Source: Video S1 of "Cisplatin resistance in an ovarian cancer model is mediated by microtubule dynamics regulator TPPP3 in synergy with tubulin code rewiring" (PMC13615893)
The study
The authors compare cisplatin-sensitive, -resistant and -re-sensitized ovarian cancer cells and, with purified tubulin, test whether cisplatin itself acts on microtubules.

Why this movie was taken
It is part of the cell-free test of cisplatin on single microtubules. No cells are present. Porcine brain tubulin (10 µM, with GTP) is added to GMPCPP-stabilized microtubule seeds fixed to the glass, at 30 °C. Imaging is label-free interference reflection microscopy: microtubules appear as dark lines on a grey, speckled background, and the stable seed is highlighted in blue. Dark line extending beyond the blue is microtubule assembled from the added tubulin. Three panels, left to right: control (no cisplatin), 5 µM cisplatin, 10 µM cisplatin, one seed each. The printed clock runs from 0.00 to 37.44 min, about 0.16 min per frame (the methods state acquisition every 5 s). Scale bars 5 µm.

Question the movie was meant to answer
How do the microtubule ends behave over time in each condition, and does this differ with cisplatin concentration?

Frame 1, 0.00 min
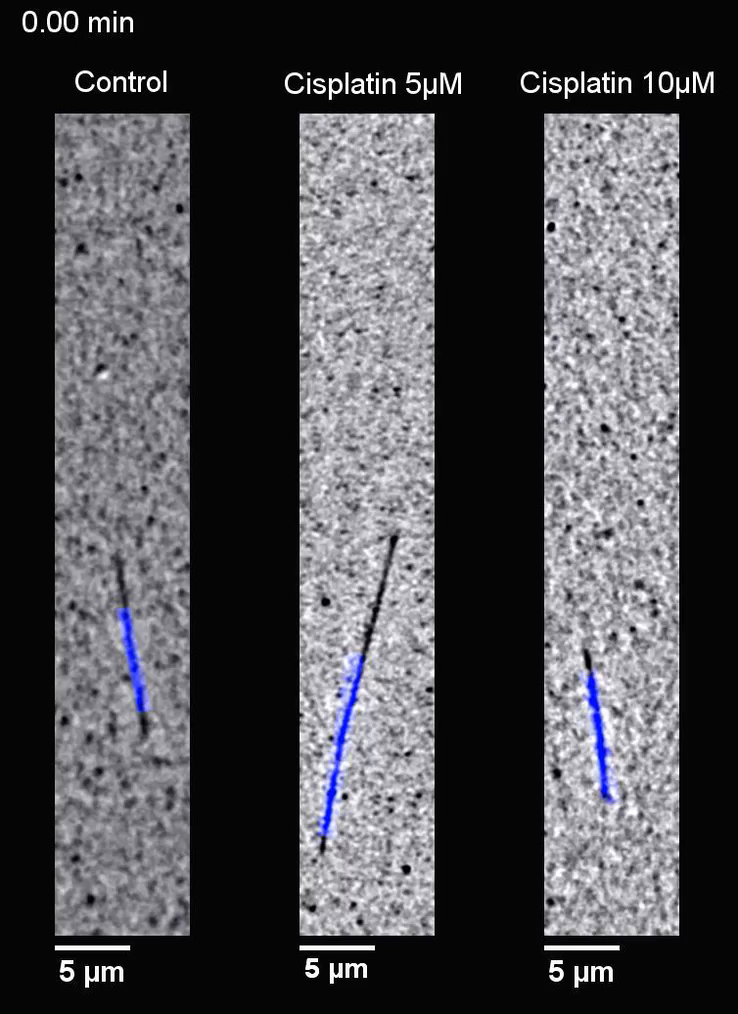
Each panel holds a single microtubule, a hollow tube of αβ-tubulin dimers, growing from a seed that cannot readily depolymerize because its GMPCPP is hydrolysed very slowly. Free GTP-tubulin adds to both seed ends, usually faster at the plus end. Hydrolysis soon after incorporation leaves a strained GDP lattice held together by a GTP-rich cap. From other work, losing that cap triggers catastrophe, rapid shrinkage that typically stops at the seed, from which growth can restart. With no cells, DNA or microtubule-associated proteins added, the assay asks whether cisplatin itself alters growth, shrinkage, catastrophe or regrowth, through tubulin or the lattice.

Assembly has already begun at clock zero. The control seed carries about 3.5 µm of new lattice at one end and 1.5 µm at the other; the 5 µM microtubule has about 8 µm and 1 µm; the 10 µM one has only about 1.5 µm at one end and no clear extension at the other. The longer arms are probably plus ends, though polarity is unmarked. These lengths do not yet show a drug effect: one frame cannot distinguish growing from shrinking ends, each condition is a single microtubule, and the time since tubulin addition may differ.

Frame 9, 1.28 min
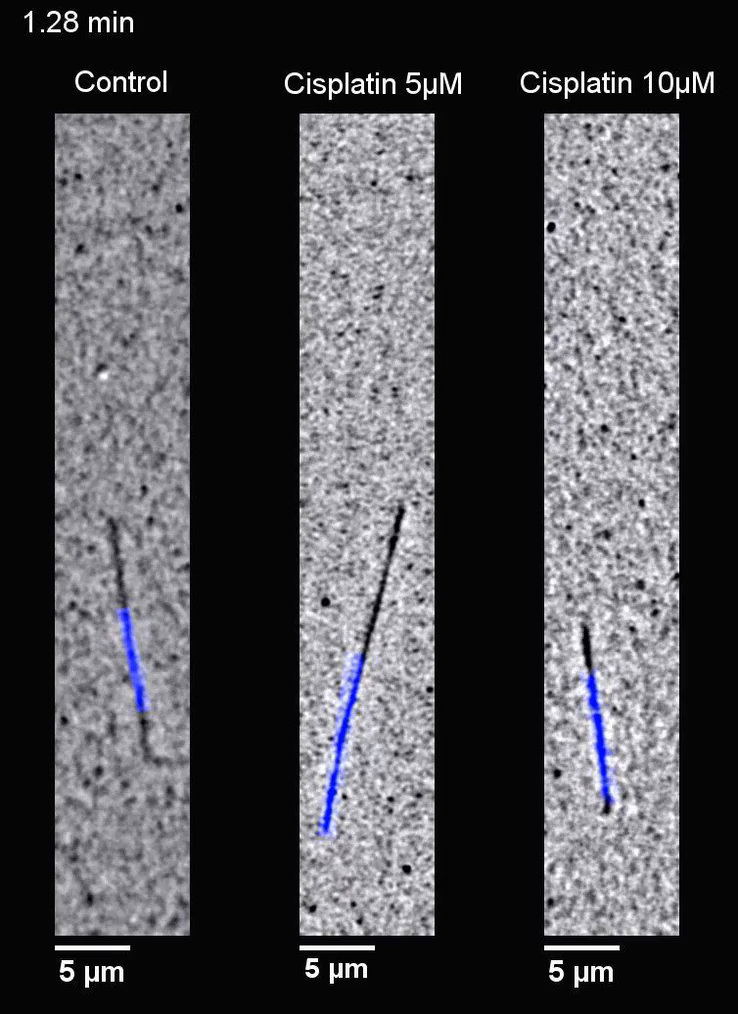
All three longer ends are in net growth, so neither cisplatin dose blocks GTP-tubulin addition. The control arm lengthens from about 3.5 to 6 µm (roughly 2 µm/min), the 5 µM arm gains nearly 2 µm and the 10 µM arm about 1.7 µm (each about 1.3-1.5 µm/min). This difference hints at slower assembly with drug, but one microtubule per condition over about a minute cannot establish it.

The shorter ends behave independently of the longer ones. The control's gains about 1.5 µm; the faint sideways line it now meets was already there, so the lattice has not bent. The 5 µM microtubule loses its 1 µm stub between about 0.16 and 0.64 min, back to the seed, while its other end keeps growing. This is a catastrophe, probably through local cap loss, and it has not visibly regrown. At 10 µM, a short stub emerges from the previously bare seed end, showing that this end can also start assembly.

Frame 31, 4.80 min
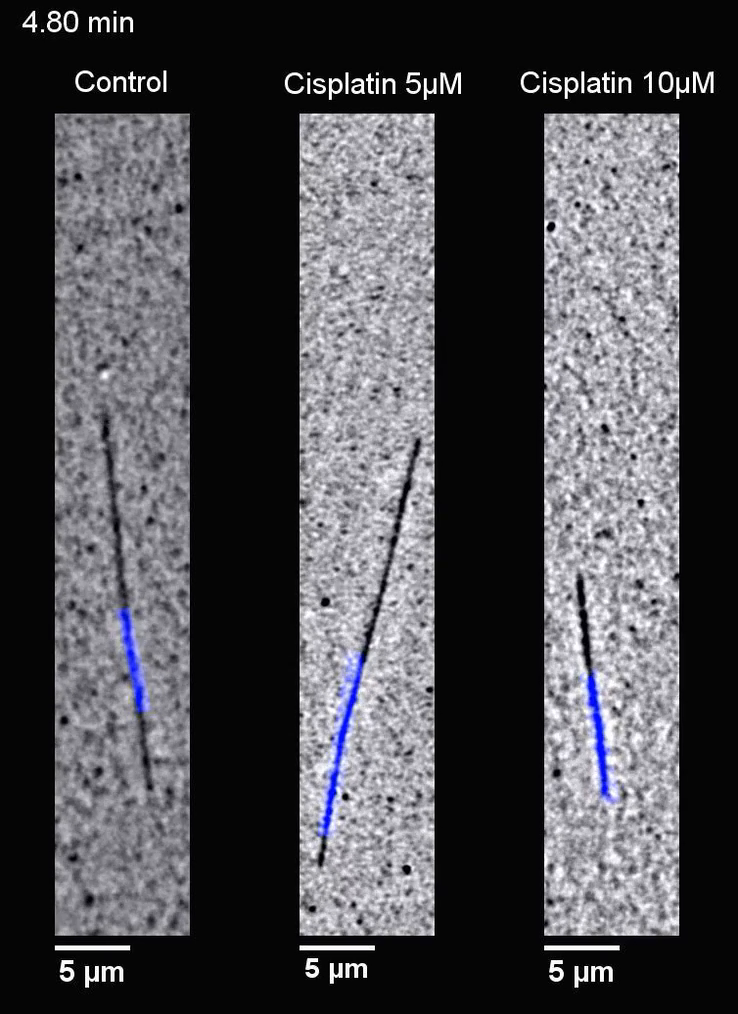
The three longer ends stay in one unbroken growth phase, so their GTP caps are being renewed at least as fast as hydrolysis erodes them, at both cisplatin doses. The control arm reaches about 13 µm (2 µm/min), the 5 µM arm nearly 15 µm (about 1.3 µm/min) and the 10 µM arm about 6.5 µm (about 0.9 µm/min). The slower growth with drug now persists and is graded with dose. Less addition-competent tubulin or poorer dimer retention at the tip could explain it, but so could variation between single microtubules.

The shorter ends grow more slowly, strengthening their assignment as minus ends. The control's gains about 2 µm, passing straight beyond the faint sideways line. The 5 µM end restarts from its seed by 1.92 min and reaches about 2 µm, at a rate similar to control, so that earlier catastrophe was recoverable. At 10 µM, the stub grows to about 1.5 µm, then undergoes catastrophe between 2.72 and 3.04 min and shortens to about 1.5 µm inside the highlighted region. That highlight therefore probably covers some labile lattice as well as stable seed. Regrowth starts at once, near 0.5 µm/min, and has refilled about two thirds of the lost highlighted stretch.

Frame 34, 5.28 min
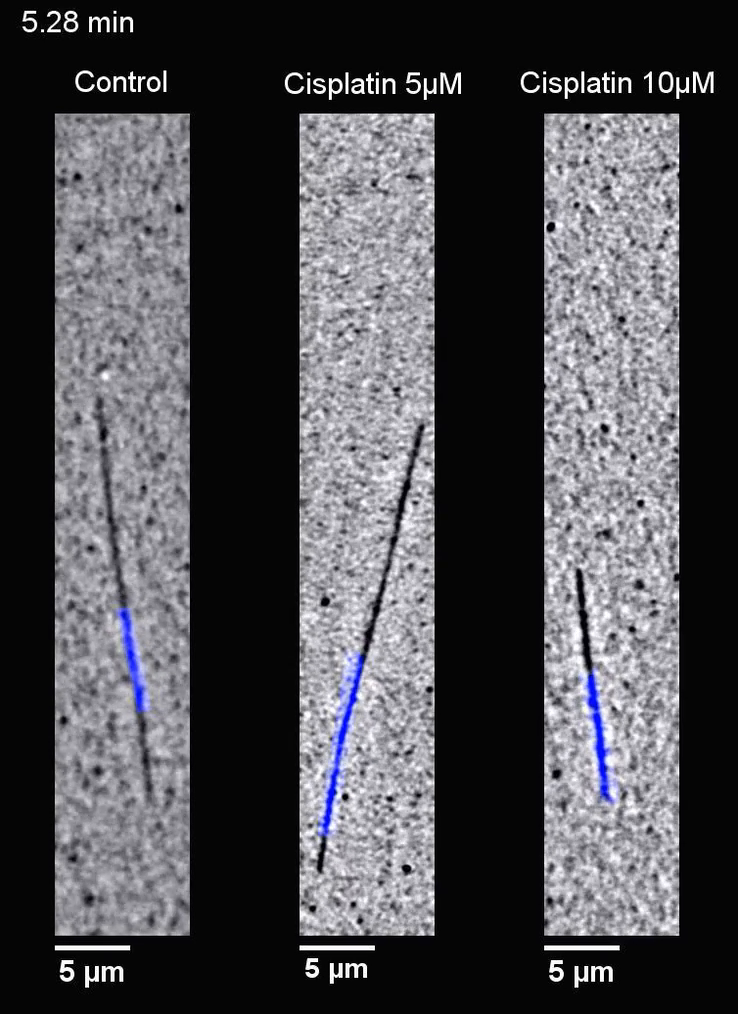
All six ends are now growing, with no catastrophe, so tubulin addition is outpacing cap loss at every one of them. The control's longer arm and the 5 µM arm each gain about 1 µm in this half minute, while the 10 µM arm gains only about 0.4 µm. The 10 µM end therefore remains clearly slowest, but control and 5 µM cannot be told apart over so short an interval. The shorter ends in control and 5 µM also extend, by roughly half a micrometre each.

The 10 µM microtubule's other end is also rebuilding, creeping forward by about 0.2 µm through the highlighted region it vacated and now lying just short of its edge. Dimer addition at roughly half a micrometre per minute matches the minus ends elsewhere, so cisplatin is not stopping assembly at this end. Its restart needed no long wait, as expected if the collapse left an end that dimers could readily extend.

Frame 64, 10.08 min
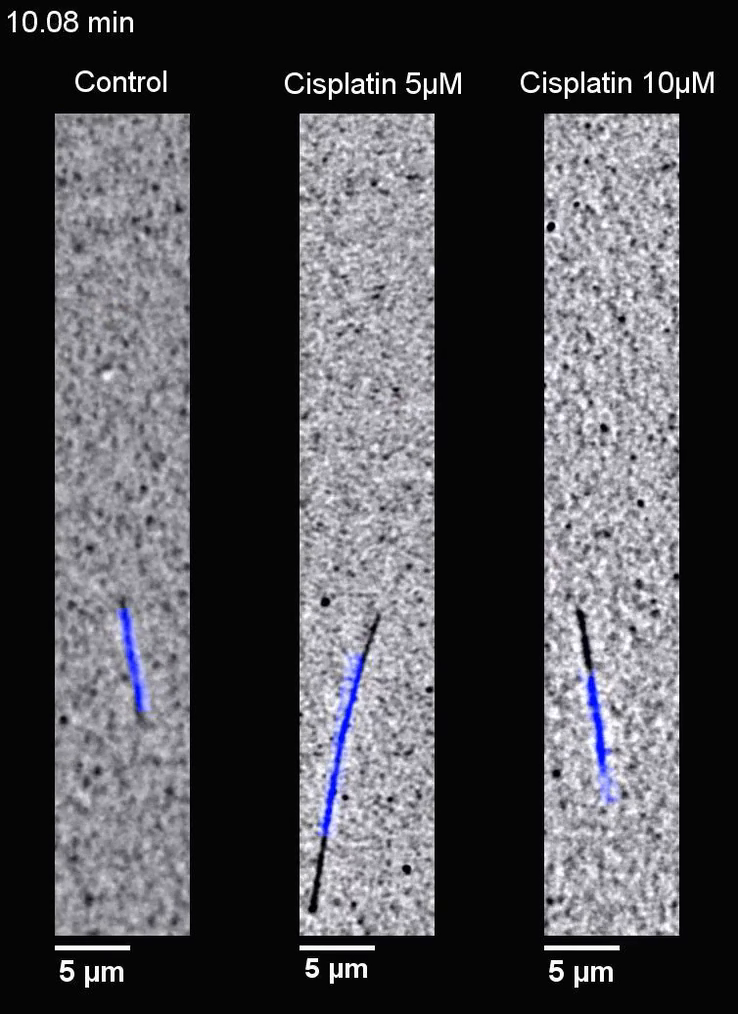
All three longer ends now undergo catastrophe, showing that dynamic instability operates with or without cisplatin. Both drug-treated arms (about 17 and 8 µm) start to collapse near 6.4 min, while the control grows to about 19 µm before collapsing after 8.64 min. Each loses its whole arm within 0.8 min, far faster than it grew, as expected when cap loss lets strained GDP-tubulin peel away. The control's 8 µm shorter arm disappears in the same interval, perhaps by coincidence, since the stable seed separates the ends.

Stable lattice survives and templates new growth almost at once. The 10 µM arm reaches about 4 µm; the 5 µM end first retreats about 1.5 µm inside its highlight, refills it by about 8 min and reaches nearly 3 µm. Both regrow at roughly 1.3-1.4 µm/min, which weakens my earlier suggestion of dose-graded slowing. The control has only a small new stub. The earlier catastrophes with drug could reflect weaker caps, but single random lifetimes cannot show that.

The 5 µM shorter end keeps growing to 5 µm. The 10 µM one stays dynamic: it refills the highlight, collapses by 6.88 min, regrows at about 0.5 µm/min and has just collapsed again.

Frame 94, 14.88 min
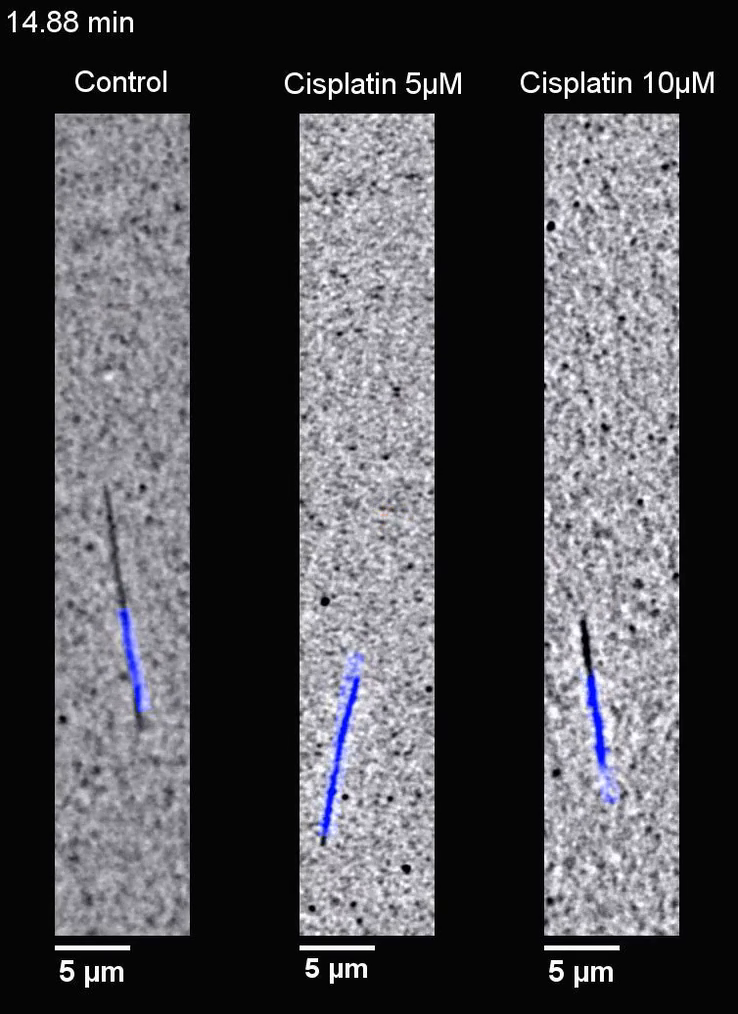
Repeated growth and catastrophe now separate the three probable plus ends. The control regrows without interruption to about 8 µm. The 5 µM arm reaches about 9 µm, then collapses after 14.40 min, again to about 1.5 µm inside its highlight. At 10 µM, the arm fails sooner, at only about 5 µm, soon after 11.04 min; it restarts within half a minute and reaches nearly 4 µm. Both treated ends have now had two catastrophes, the control one, but so few events cannot distinguish a weaker GTP cap from chance.

Growth runs at about 1.6 µm/min in control, 1.5 at 5 µM and 0.9 late in the 10 µM phase. Slowing at 10 µM is therefore plausible again, whereas 5 µM is close to control. Slower dimer addition would probably thin the cap.

The probable minus ends fail in every condition. The 5 µM one, after reaching about 6 µm, collapses between 12.00 and 12.16 min and stays at its seed until a small stub appears by 14.88 min. The control's grows to about 2 µm and twice shortens to 1 µm, stopping partway each time, as a rescue would. The 10 µM one nearly refills its highlight, then collapses back inside it between 14.40 and 14.72 min.

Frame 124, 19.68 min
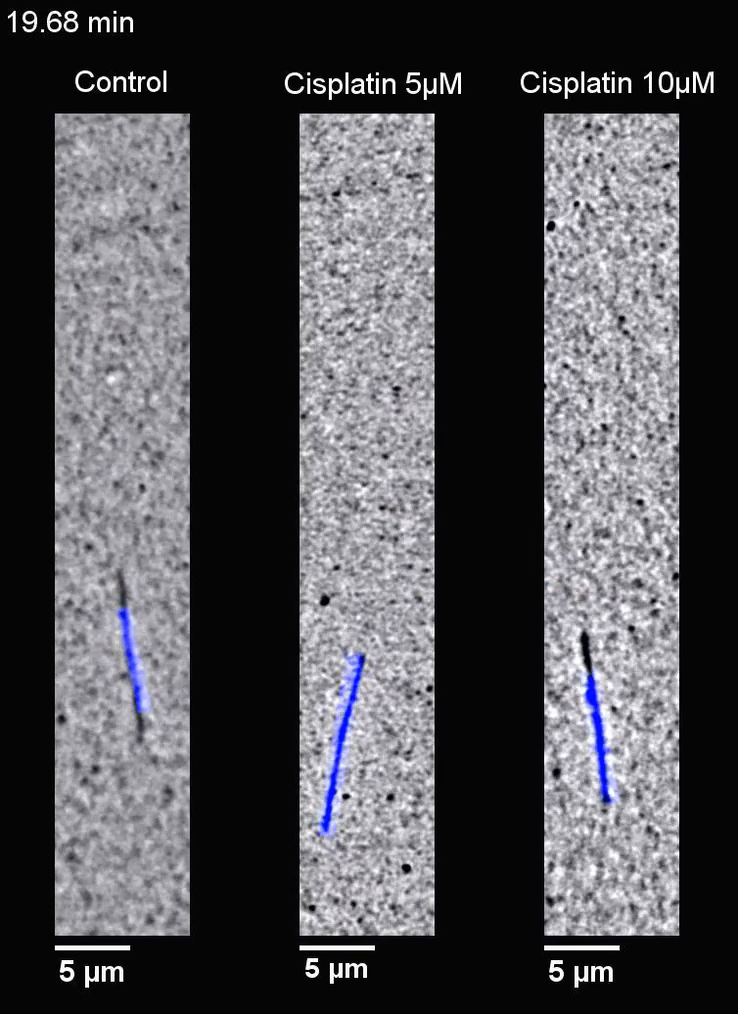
All three probable plus ends go through another catastrophe. The control arm reaches about 10.5 µm, starts shrinking after 16.96 min, is under 4 µm long by 17.28 and bare by 17.60. The 10 µM arm falls from between 5 and 6 µm after 17.28 min, and the 5 µM arm from between 4 and 5 µm after 18.40. An asterisk appears beside each tip about half a minute before it fails, probably the authors' mark for these catastrophes.

Treated arms have now failed three times each against twice in control, and at shorter lengths on average (4-17 and 5-8 µm, versus 10-19). That fits a less durable GTP cap with cisplatin, but the events remain few.

A simple growth-rate effect looks weaker: the 10 µM arm restarts quickly, reaching nearly 3 µm at about 1.5 µm/min, similar to control's regrowth to about 2.5 µm. The 5 µM arm grew equally fast before failing, so its cap was probably lost despite brisk addition.

The 5 µM minus-end stub vanishes after 19.36 min, as its plus end finishes refilling the highlight. The 10 µM minus end grows steadily at about 0.5 µm/min, refills its highlight and just passes it. Control's grows to nearly 4 µm, then shortens only to about 2 µm.

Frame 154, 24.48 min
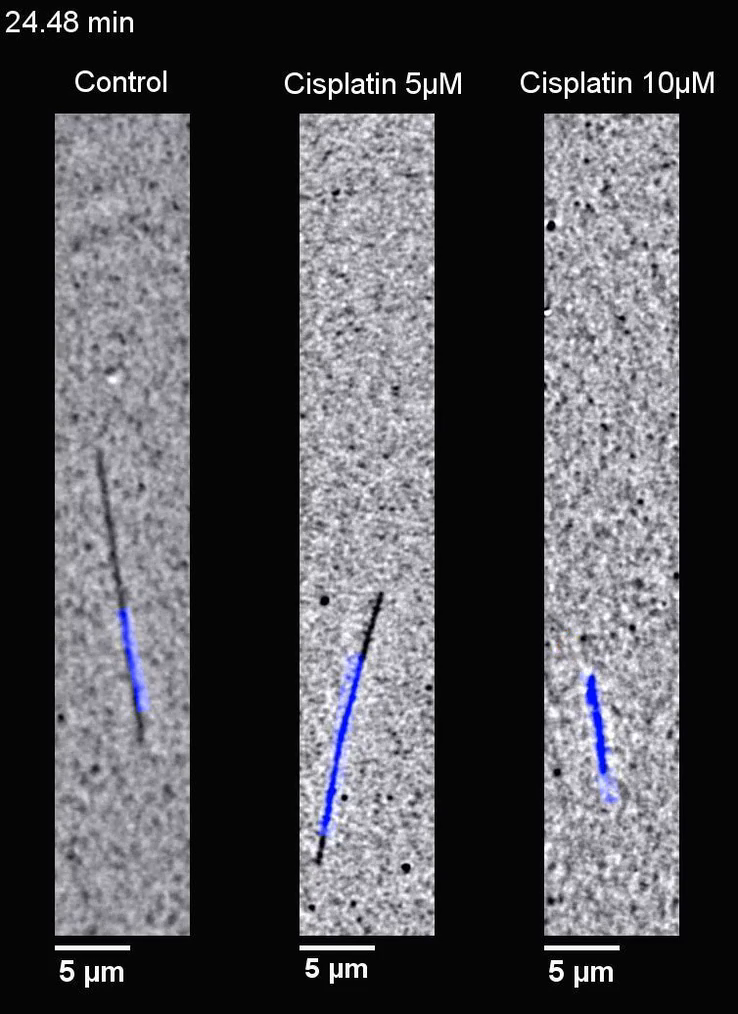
The treated probable plus ends keep losing their caps early, while the control grows without a break from about 2.5 µm to about 10.5 µm (roughly 1.7 µm/min). The 5 µM end drops a stub of only about 1 µm after 20.48 min, retreats inside its highlight, refills it by about 21.6 and reaches about 4.5 µm. The 10 µM end collapses from about 4 µm after 20.96 and again from 3 µm after 24.16, its growth having slowed to about 0.6 µm/min in the last minute.

That makes four and five catastrophes with drug against two in control, strengthening the case for a less durable cap, though still in one microtubule each. Because the 5 µM end regrows at about 1.5 µm/min, slower addition alone would not explain it.

The probable minus ends keep cycling in every condition. The 5 µM one regrows to about 2 µm and briefly loses 1 µm; the control's shortens from 3.5 to 2 µm near 23.4 min. The 10 µM one loses over 2 µm alongside its plus end at 21.12 min, retreating inside the highlight, regrows at its usual half micrometre per minute and collapses again by 24.16. Two ends failing together may be coincidence, since stable seed lies between them.

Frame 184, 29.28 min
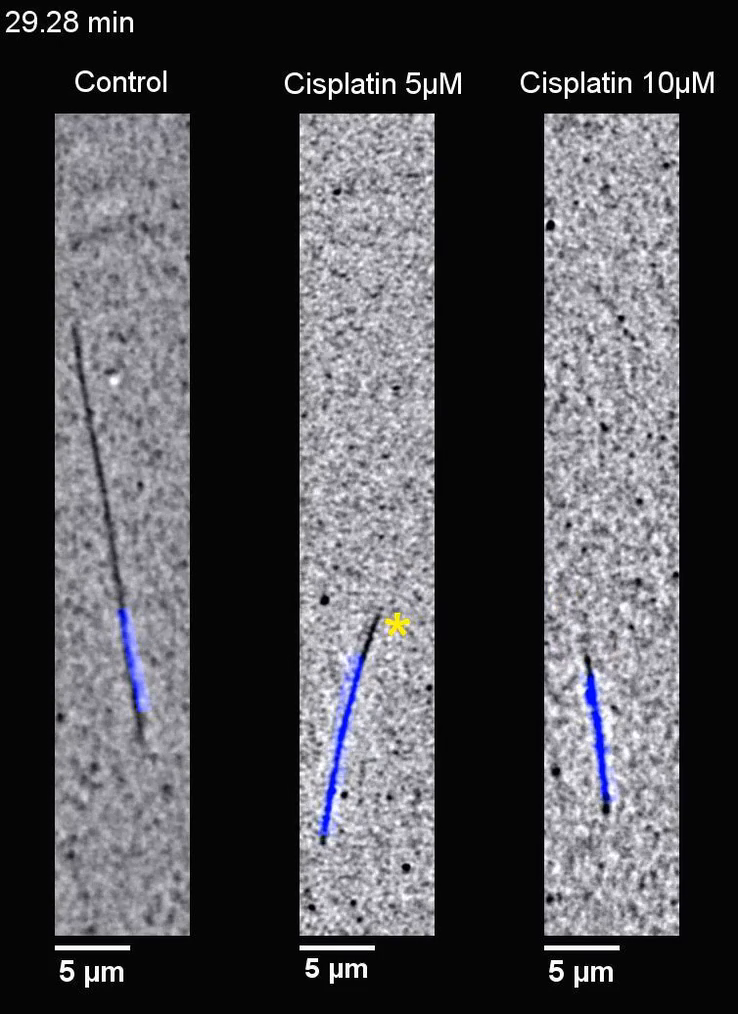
The split between the probable plus ends widens, with the control's GTP cap holding while the treated ends keep losing theirs. The control grows without a break from 10.5 to about 19 µm (1.8 µm/min). The 5 µM arm collapses from about 5.5 µm after 25.76 min, again retreating 1.5 µm inside its highlight; it refills that stretch by about 27 min and regrows to nearly 3 µm. Its new asterisk suggests another catastrophe, not yet visible. The 10 µM arm fails from about 1 µm after 25.44 and from nearly 4 µm after 28.16, then restarts. The count is now five and seven against two.

Before its last failure the 10 µM arm gained nearly 2 µm/min, matching control, so slow addition alone cannot explain its short life. Faster cap loss or weaker lattice contacts remain possible. The 5 µM end stops at the same place after each plus-end collapse, which fits a true seed edge lying inside the highlight better than progressive seed loss.

Probable minus ends are dynamic too: the control's shortens from about 4 to 2 µm near 29 min, and the 5 µM one collapses alongside its plus end. The 10 µM one grows steadily through its highlighted region and nearly 1 µm beyond it.

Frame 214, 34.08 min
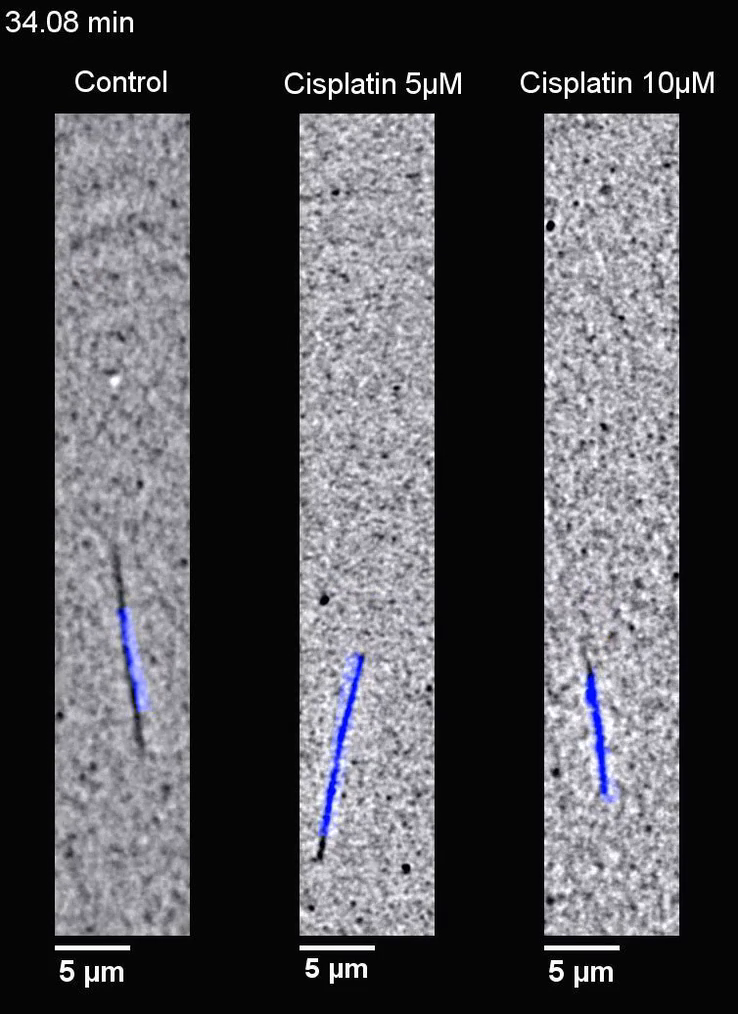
The control's GTP cap finally fails after more than 12 min of continuous growth. Its probable plus end passes 20 µm by 30.08 min, is shrinking by 30.88 and bare by 31.36, then regrows to about 4 µm at roughly 1.8 µm/min. This third catastrophe shows that long life in control was a lower failure rate, not stability.

The treated ends fail much sooner. The 5 µM arm collapses from about 3 µm after 29.28, confirming the asterisk, and again from over 3 µm after 32.64. The 10 µM arm climbs to about 5 µm, collapses after 32.32, and loses a stub of under half a micrometre at 33.44, which also carries an asterisk. The count is now seven and nine against three. Regrowth within half a minute argues that cisplatin destabilizes growing ends more than it blocks assembly.

The 10 µM minus end grows to about 2.5 µm beyond the highlight, its longest yet, then collapses between 32.96 and 33.28 min to about 1.3 µm inside it and starts refilling. The 5 µM plus end does the same on its side, supporting labile lattice under the highlight rather than seed loss. The 5 µM minus end loses a 1 µm stub near 31.1 and regrows to 2 µm; the control's shortens only partly, from 4 to 2 µm.

